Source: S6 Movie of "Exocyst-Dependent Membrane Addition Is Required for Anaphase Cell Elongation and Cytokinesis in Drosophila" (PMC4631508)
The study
The authors examine dividing spermatocytes in Drosophila testes, comparing wild type with onr and fun mutants, which affect the exocyst subunits Exo84 and Sec8. The exocyst is a complex that tethers vesicles to the plasma membrane. They segment cells in 3D to measure surface area, volume and shape over time.

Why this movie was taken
It is the fun (Sec8) mutant example, alongside wild-type and onr movies. A male germline cell, dissected and placed in oil, expresses PLCδ-PH-GFP (plasma membrane) and β-Tubulin-GFP (spindle and microtubules). Both are GFP and are imaged together in one greyscale channel. Spinning disc confocal, single panel; z-stacks with 1 µm spacing were taken every 60 s. The caption gives a 10 µm scale bar, but none is evident in the two frames seen. There is no visible clock, and whether each of the 104 file frames is one 60 s time point, or whether playback repeats, is not stated.

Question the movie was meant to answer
How do the outline of the cell and its microtubules change over time in a fun mutant cell during division?

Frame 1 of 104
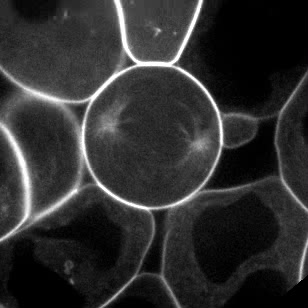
This is a male germline cell, probably a spermatocyte in meiosis, dividing among its neighbours. The PH domain binds PI(4,5)P2 and so outlines the plasma membrane, while tubulin marks the microtubules. Normally, centrosomal asters separate and organise a bipolar spindle. At anaphase the cell elongates, and an actomyosin ring, positioned by spindle microtubules, pinches its middle.

Splitting one sphere into two equal spheres of the same total volume takes about 26% more surface, drawn from membrane folds or from vesicles added to the plasma membrane. Exocyst tethers such vesicles, so this fun (Sec8) mutant tests whether the cell can still elongate, furrow and stay divided when membrane delivery is impaired.

At this moment the cell is almost spherical, with no furrow or polar elongation, as expected of a rounded cell before anaphase. Its two asters already sit on opposite sides near the cortex, so centrosome separation does not seem to be blocked. Microtubules reach inward from each aster, but no dense spindle spans the centre, which suggests prometaphase or thereabouts; chromosomes are unlabelled, and one optical plane could miss fibres. The flattened cortex against one neighbour probably reflects contact pressure. The outline is smooth and continuous, so no surface defect is evident yet.

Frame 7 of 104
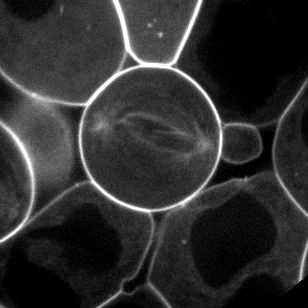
The two asters are now building a bipolar spindle between them, which supports the earlier prometaphase reading. A single microtubule bundle first runs inward from one aster and bridges toward the other. More bundles then join it, and by now several arc from pole to pole around darker gaps in a spindle-shaped array. The bundles are probably stabilised by capturing kinetochores and by crosslinking with microtubules from the opposite pole. The gaps may be where the unlabelled bivalents and remaining nuclear material exclude tubulin. In Drosophila spermatocytes, a fenestrated nuclear envelope and layers of ER-derived membrane are known to surround the spindle (PMC8870657), which could contribute to this outline.

The poles move about 15% farther apart, most of it while the first bundle forms, and each ends close to the cortex. The plasma membrane stays smooth and nearly circular, so the cell has not begun anaphase elongation or furrowing. Loss of Sec8 function does not visibly prevent spindle assembly here; the steps likely to demand more surface have yet to start.

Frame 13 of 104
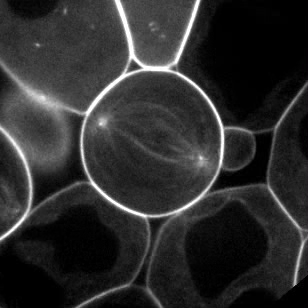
The spindle is settling into a metaphase-like state: it turns and broadens but hardly lengthens. The pole facing the small neighbouring profile shifts steadily along the cortex while the opposite pole moves slightly the other way, tilting the axis by roughly 8°. The cell's contacts with its neighbours stay in place, so the spindle probably turns within the cell, perhaps through cortical dynein pulling on astral microtubules. Rolling of the whole cell is less likely but not excluded.

Both asters have condensed to compact bright foci, one before the other, consistent with pole focusing, although centrosomes entering the optical plane would look similar. The pole-to-pole bundles bow farther apart around a dim central region, where the unlabelled bivalents probably lie; chromosome alignment cannot be judged.

The PH-marked plasma membrane remains round, with no polar elongation or furrow. Anaphase is therefore not evident, and the fun mutant cell still maintains a bipolar spindle before its main surface demand.

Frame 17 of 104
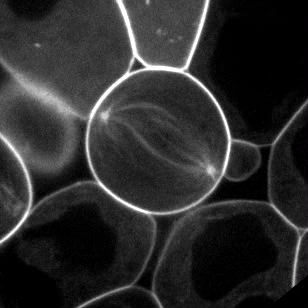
The spindle now lengthens as it keeps turning. The poles move apart steadily by about 12%, and each approaches the cortex, while the axis tilts roughly another 7°. Both pole foci stay compact, and the bundles run more distinctly between them. Stronger astral pulling or sliding of overlapping microtubules could drive this, perhaps as late metaphase gives way to anaphase. A spindle levelling into the optical plane would look similar, and with unlabelled chromosomes, anaphase onset cannot be called.

The plasma membrane has not followed: the cell remains nearly circular, with almost unchanged diameters and no furrow. The spindle is therefore using space already available inside the rounded cell, and this section shows no demand for extra surface yet.

Neighbours are also shifting: the contact with the cell above widens, and the small neighbour slides in the same direction as the nearer pole. Contacts on the opposite side do not rotate with it, which argues against simple rolling of the whole cell, although local rearrangement could contribute.

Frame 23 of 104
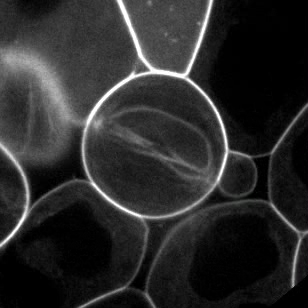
The spindle now stops turning and lengthening appreciably and rearranges its bundles instead. Its axis holds steady and its poles move only about 4% farther apart, already close to the cortex. Several microtubules gather into a dense, straighter pole-to-pole tract, while one bundle separates and bows toward the cortex around a clear region. In Drosophila spermatocytes, anaphase microtubules are known to form interior and peripheral central-spindle bundles, the latter reaching the equatorial cortex to guide furrowing. This could be the start of that process, although only one side shows such an arc and the chromosomes remain unseen. The pole foci dim, consistent with changing asters or simply with centrosomes leaving the optical plane.

The cell's diameters barely change and no furrow appears, so the spindle is still remodelling ahead of cell shape.

A neighbour beside one pole gradually reveals its own long microtubule bundles as its blurred profile bulges outward. It is probably also dividing, as expected of synchronous cyst-mates, but movement into focus could explain its apparent growth.

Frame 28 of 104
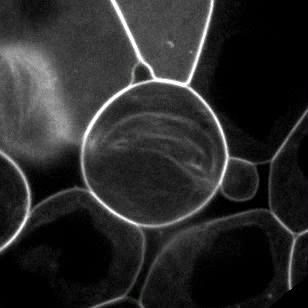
The cell now appears to enter anaphase A, when shortening kinetochore fibres draw chromosomes poleward. The dense pole-to-pole tract loosens, then leaves two short, bright bundles, one near each pole, and the gap between their inner ends widens steadily. Those ends probably mark kinetochore attachments, but the chromosomes are unlabelled and bundles leaving the optical plane could mimic shortening. Much of the earlier dense tract was therefore probably kinetochore fibres.

Other microtubules persist as long arcs bowed towards the cortex on one side. The additional arcs strengthen the idea that a central spindle is forming, though its bundles have not visibly settled on an equatorial site. The poles hardly separate, by about 3% at most, which fits chromosome movement without much spindle lengthening. The pole away from the small neighbour slides along the cortex and swings the axis back by about 9°, undoing part of the earlier tilt.

The plasma membrane stays nearly round, without polar elongation or a furrow. Loss of Sec8 function thus does not visibly prevent this spindle transition, but the surface-demanding shape change has not begun.

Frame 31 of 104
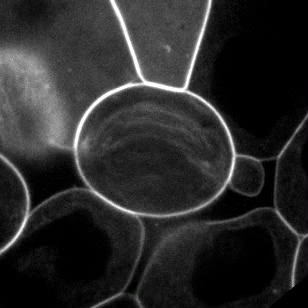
The cell now begins anaphase elongation, its first real change of shape. It holds its outline at first, then stretches along the spindle axis by about 9% and narrows across it by about 6%. The short bundles near the poles retract and fade and their inner ends move farther apart, supporting the anaphase A reading. The poles separate by about 8%, as far as the dim pole beside the small neighbour can be followed, so the spindle lengthens in step with the cell. Anaphase B sliding therefore probably contributes, alongside polar cortex relaxation and equatorial contraction.

The arcs spread into several strands closer to the equatorial cortex, and faint fibres appear on the opposite side, as expected if peripheral bundles are forming. The equator remains convex, without a furrow.

So this fun mutant cell can start elongating. If it is roughly a prolate ellipsoid, such a shape needs only about half a percent more surface than a sphere of equal volume, so this barely tests membrane delivery. The small neighbour at one pole is pushed outward, while a membrane-bounded pocket beside the upper neighbour closes in this plane.

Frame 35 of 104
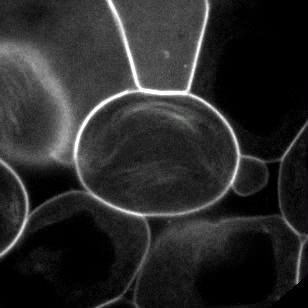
The cell continues anaphase, but its shape change is now mainly equatorial. Its cross-axis diameter falls by about 6% while its length grows only 2–3%. Most of the inward movement is on the side facing the upper neighbour, where the membrane is flattened along the contact. Early actomyosin contraction could do this, but neighbour pressure or a shift of the section could too, and there is no clear furrow.

The central spindle is taking shape. The loose arcs gather into a brighter bundle under that equatorial cortex, with a dark interior below, while strands on the opposite side become distinct. Both sides now have peripheral microtubules, as expected if they are to signal where the ring assembles. The remaining pole focus fades, probably through aster rearrangement or loss from the plane.

Modelled as an ellipsoid, this shape still needs only about 1% more surface than an equal-volume sphere, so Sec8 loss is barely tested. The pocket beside the upper neighbour briefly reappears, so its earlier closure was not lasting.

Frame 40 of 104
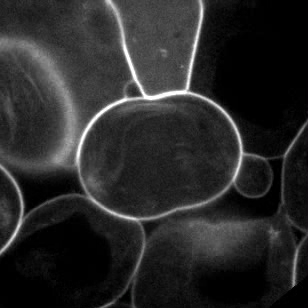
The cell has begun cytokinesis: its equatorial cortex now bends inward on both sides. The lower side flattens first, then both sides turn concave, while cell length hardly changes and the waist narrows by about 5%. Contraction on opposite sides favours an assembling actomyosin ring over neighbour pressure alone. The two dents are offset, so the division plane is oblique, roughly perpendicular to an axis through the visible aster if the hidden pole lies opposite.

The furrow's upper side bends the contact with the upper neighbour without detaching it. Beneath it the peripheral bundle flattens against the cortex, consistent with ring positioning, whereas the lower strands fade, perhaps leaving the plane. At one pole an aster brightens again, so its earlier dimming was not permanent; a curved strand beside it encloses a darker area, possibly where a daughter nucleus is reforming.

This fun mutant cell can therefore initiate furrowing. The dents are still shallow, so its capacity for deep ingression, and for the surface that needs, remains untested.

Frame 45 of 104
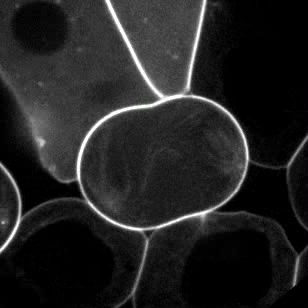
The cell deepens its furrow on one side while the other side hardly follows. In an unchanged plane, the cortex facing the upper and large left neighbours folds into a notch about twice as deep as before, whereas the opposite concavity stays shallow. The waist narrows by about 5%, so the ring is probably still pulling, but unevenly. Cell length does not increase. The left aster slides along the cortex and the division axis tilts about 9° further. The bundle beneath the upper cortex fades as the notch forms, through central-spindle remodelling or departure from the plane.

The final view is at a different depth: the dividing neighbour and the small neighbour vanish together, and dark, probably nuclear, areas appear in others. The cell's greater length and wider waist there cannot be read as growth or furrow opening. This section does reveal a second aster in the opposite lobe, and the furrow lies nearly perpendicular to the line between the asters, supporting the earlier inference about the hidden pole and spindle-guided furrow placement.

In the wild-type movie, the waist falls to about half its width within seven or eight frames of its first indentation, beside thick midzone bundles. This furrow is already lagging, as limited membrane supply or weak contraction could explain.

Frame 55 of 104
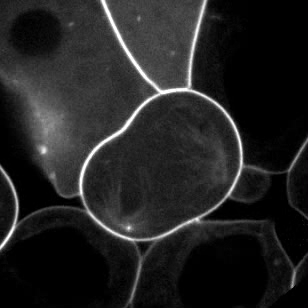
The cell is still in cytokinesis, but its furrow has almost stalled and stays uneven. The cortex facing the large left neighbour bends into a sharper notch, while the opposite side stays only shallowly concave. The waist narrows by no more than a few percent and cell length does not increase. The ring therefore appears to hold the cell without dividing it, over a span in which the wild-type cell pinches to a narrow bridge. Limited membrane supply after Sec8 loss could explain this, as could weak or uneven ring contraction.

The division axis tilts roughly another 20°, and the asters turn in the same direction by about 15°. This keeps furrow and spindle poles roughly aligned, and with shifting neighbour contacts it suggests that the cell itself is turning. The lower aster sharpens into a compact focus near the cortex, its fibres flanking a dark oval that is probably a reforming nucleus. The opposite aster remains a broad fan. Few microtubules cross the waist, so this section shows no compact midzone bundle like the one that fills the wild-type furrow, though it could lie in another plane.

The small neighbour returns into view, so its earlier disappearance was a focus effect.

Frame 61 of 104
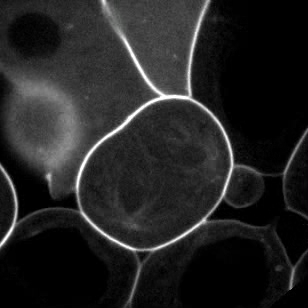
The cell is now losing its cleavage furrow instead of closing it. The side facing the lower neighbours straightens first and then turns convex. The notch against the large left neighbour resists longer, softening unevenly until only a slight dent remains. The waist widens by about 6% and the cell shortens slightly, so the two lobes are merging back into one rounded outline. The ring has probably weakened or lost its hold on the cortex, letting cortical tension and internal pressure push the equator outward. Too little membrane delivery after Sec8 loss could cause this, as could poor ring anchoring or a missing midzone. The last view may be at a slightly different depth, but the retreat starts before it.

Spindle poles have not come back together. Microtubules at each end flank a dark oval, and the one in the upper lobe is newly distinct. If both are reforming nuclei, the cell is heading for a binucleate state, consistent with the failed cytokinesis known from fun mutants.

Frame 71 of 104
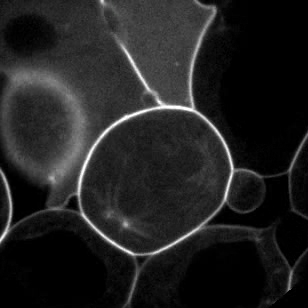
The cell finishes reversing its cleavage and is again a single rounded compartment. The remaining notch against the large left neighbour flattens first, then the contact bows outward, and the former waist widens by roughly another 5%. No membrane crosses the interior, so this section shows no separated daughters. This gradual, smooth regression suggests that the furrow lost ring tension or anchoring and was not held by sufficient added membrane, but the images do not reveal which failed first after Sec8 loss.

The microtubule cycle continues despite failed cytokinesis. The asters stay on opposite sides, and the lower one resolves into two bright foci near a persistent dark oval, while the opposite aster briefly shows two spots before fading to a diffuse fan. If this is meiosis I, centriole pairs are probably separating to supply meiosis II poles, although a change of focus could reveal foci already apart. The upper oval becomes less distinct, so a binucleate state remains likely but unproven without a nuclear marker.

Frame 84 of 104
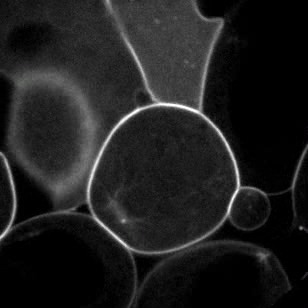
The cell stays a single compartment and settles into a rounder shape, with no new furrow or membrane across its interior in this section. Its two diameters become nearly equal, and the angular lower edge smooths as the lower neighbours draw apart and leave a gap between them. Cortical tension is probably rounding a cell that is now less constrained by contacts. The failed furrow is not being retried, as expected if the ring and its spindle cue have been dismantled.

Microtubules thin out on both sides. The lower aster keeps one sharp focus and a fainter partner, whose spacing hardly grows although the pair turns, so there is no sign yet of new spindle poles moving apart. The opposite aster fades to sparse fibres. This could be a quiet interval after meiotic exit, but bleaching or depth could also dim the fibres. The dark oval by the lower aster is clear and round at first, then loses contrast but stays faintly discernible. Neighbours' outlines also change, so a depth shift is likely and nothing suggests that the nucleus has gone.

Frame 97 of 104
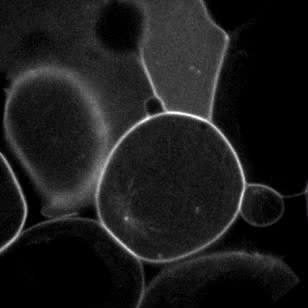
The cell remains one undivided compartment. Its plasma membrane stays smooth, its diameters barely change, and no second furrow or internal membrane forms in this section. A regression that holds this long favours real cytokinesis failure over a pause in ingression. The low signal inside also gives no sign of a large internal store of PH-marked membrane, although PI(4,5)P2-poor vesicles would be invisible to this probe.

The cell keeps a small interphase-like aster near the left cortex. Its focus blurs and then sharpens again, probably through depth changes, while fibres still fan around a dim area that may be a nucleus. Its earlier partner is no longer distinct, so the centrosomes show no sign of moving apart to build a new spindle. The opposite aster has vanished here, through disassembly or loss from the plane. One isolated spot deep in the cell appears only at the end and cannot be assigned.

Dark pockets open along the contact between two upper neighbours, probably fluid-filled gaps as contacts loosen or other depths come into view.

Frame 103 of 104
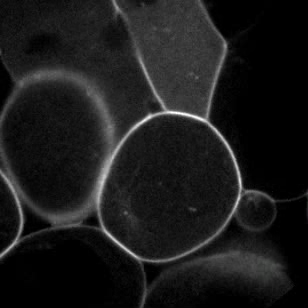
The cell ends the sequence as it has been since the furrow regressed: one undivided compartment with a smooth plasma membrane and no new furrow or internal membrane in this section. Its width falls by about 4%. However, the large left neighbour's profile broadens and the pockets beside the upper contact close over the same frames, so a drift in depth is the likeliest cause. This also weakens the earlier idea that those contacts were loosening.

The left aster holds its position and fans fibres until near the end, then dims, probably because it leaves focus. No second pole separates from it and no spindle forms, so the cell shows no entry into another division. The isolated deep spot persists, turning rounder and then elongated, so it is a real structure. It could be a centriole pair left from the vanished opposite aster, but it carries no visible fibres.

In this fun mutant cell, spindle assembly and furrow initiation thus proceeded. Elongation began but stopped at about 14% in a constant section, whereas the cell in the wild-type movie lengthens by roughly 45% as it divides. Deep ingression and furrow maintenance failed. That fits a need for Sec8-dependent membrane delivery, but this movie alone cannot prove it.

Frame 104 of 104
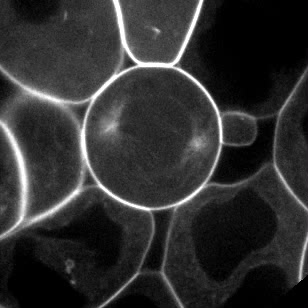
The cell has almost certainly not begun a second division here; the sequence appears to have jumped to a time point just before its first frame. In one step the two asters reappear on opposite sides near the cortex, the cell becomes almost circular, the upper contact flattens, and every neighbour changes position and outline. No cell could rebuild centrosomal asters while its whole tissue rearranges within one interval. The scene differs from the first frame only as much as neighbouring time points do, and its asters sit slightly closer together, with no bundle yet bridging them. A refocus alone would not explain the much brighter PH and tubulin signals across all cells.

Set side by side, the two states summarise the defect: a rounded cell with two strong asters ends as one undivided cell with only faint microtubules. Its section covers almost the same area as before division, only less circular, consistent with both halves having merged back together. The brightness difference suggests that bleaching contributed to the late fading of asters, so that fading should not be read purely as microtubule disassembly.

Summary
If each file frame is one 60 s time point, which is not stated, frame numbers approximate minutes. This fun mutant cell, probably a meiotic spermatocyte, begins round with two opposed asters (frame 1). By frame 7 it bridges them with a bipolar spindle, which turns and then lengthens inside a still-round plasma membrane (frames 13–17). Dense bundles occupy the axis at frame 23, then shorten toward the poles by frame 28, suggesting anaphase A. The cell elongates from about frame 30 but stops near 14% by frame 33. Peripheral microtubules gather beneath the equatorial cortex, and both sides indent by frame 40, as expected if they position an actomyosin ring.

Normally, furrowing combines ring contraction with membrane addition. Here one side deepens to frame 44 while the other stays shallow, the peripheral bundle fades, and the furrow stalls through frame 55. It opens by frame 61 and is nearly erased by frame 71. The cell then remains undivided through frame 103. Frame 104 probably shows the time point just before frame 1, not a second division.

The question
The movie answers the descriptive question clearly for this cell, within one optical section. The outline goes from round (frame 1) to slightly elongated and furrowed (frames 40–55), then back to one compartment (frame 71). Microtubules go from asters (frame 1) to a spindle (frame 23), then peripheral bundles (frames 35–40), and finally sparse asters with no compact midzone visible across the waist (frames 55–71). The cell in the wild-type movie instead lengthens by roughly 45%, halves its waist within about eight frames of first indenting, and fills its furrow with midzone bundles. Depth shifts (notably at frame 45) and bleaching limit interpretation of later sizes and fading.

The movie answers only partly why division fails. Too little elongation and a furrow that starts but does not hold fit limited membrane delivery, but neither vesicles nor the ring are labelled, and one cell per genotype is compared. Surface area needs the 3D segmentation.

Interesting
1. The spindle turns about 15° one way (frames 7–17), then swings back by about 40° by frame 44, as one pole slides along the cortex. Cortical dynein could pull astral microtubules at first; after elongation the outline turns too, so the whole cell probably rotates. I am moderately confident; 3D pole tracking with cortical landmarks, then dynein inhibition, would test it.

2. The furrow is deepest where the peripheral bundle was densest: the bundled upper cortex (frame 40) forms the deeper notch by frame 44 and probably the one that outlasts the opposite side (frame 61). In the fun movie with labelled myosin light chain, the equatorial myosin sites draw about a third closer together, then move apart as one side fades first. The ring may therefore form and contract but lose its hold unevenly. Local microtubules could strengthen it, or contact with the left neighbour could hold the notch open. Confidence is low to moderate. Imaging myosin with tubulin in isolated and contacting cells would separate these.

3. The lower aster resolves into two foci after regression (frames 65–71), but no new spindle follows. Centriole pairs may separate despite failed cytokinesis, so the centrosome cycle may run independently of cleavage. Confidence is moderate, because refocusing could reveal foci already apart. Centriole and histone markers with longer imaging would show whether a binucleate cell enters meiosis II.

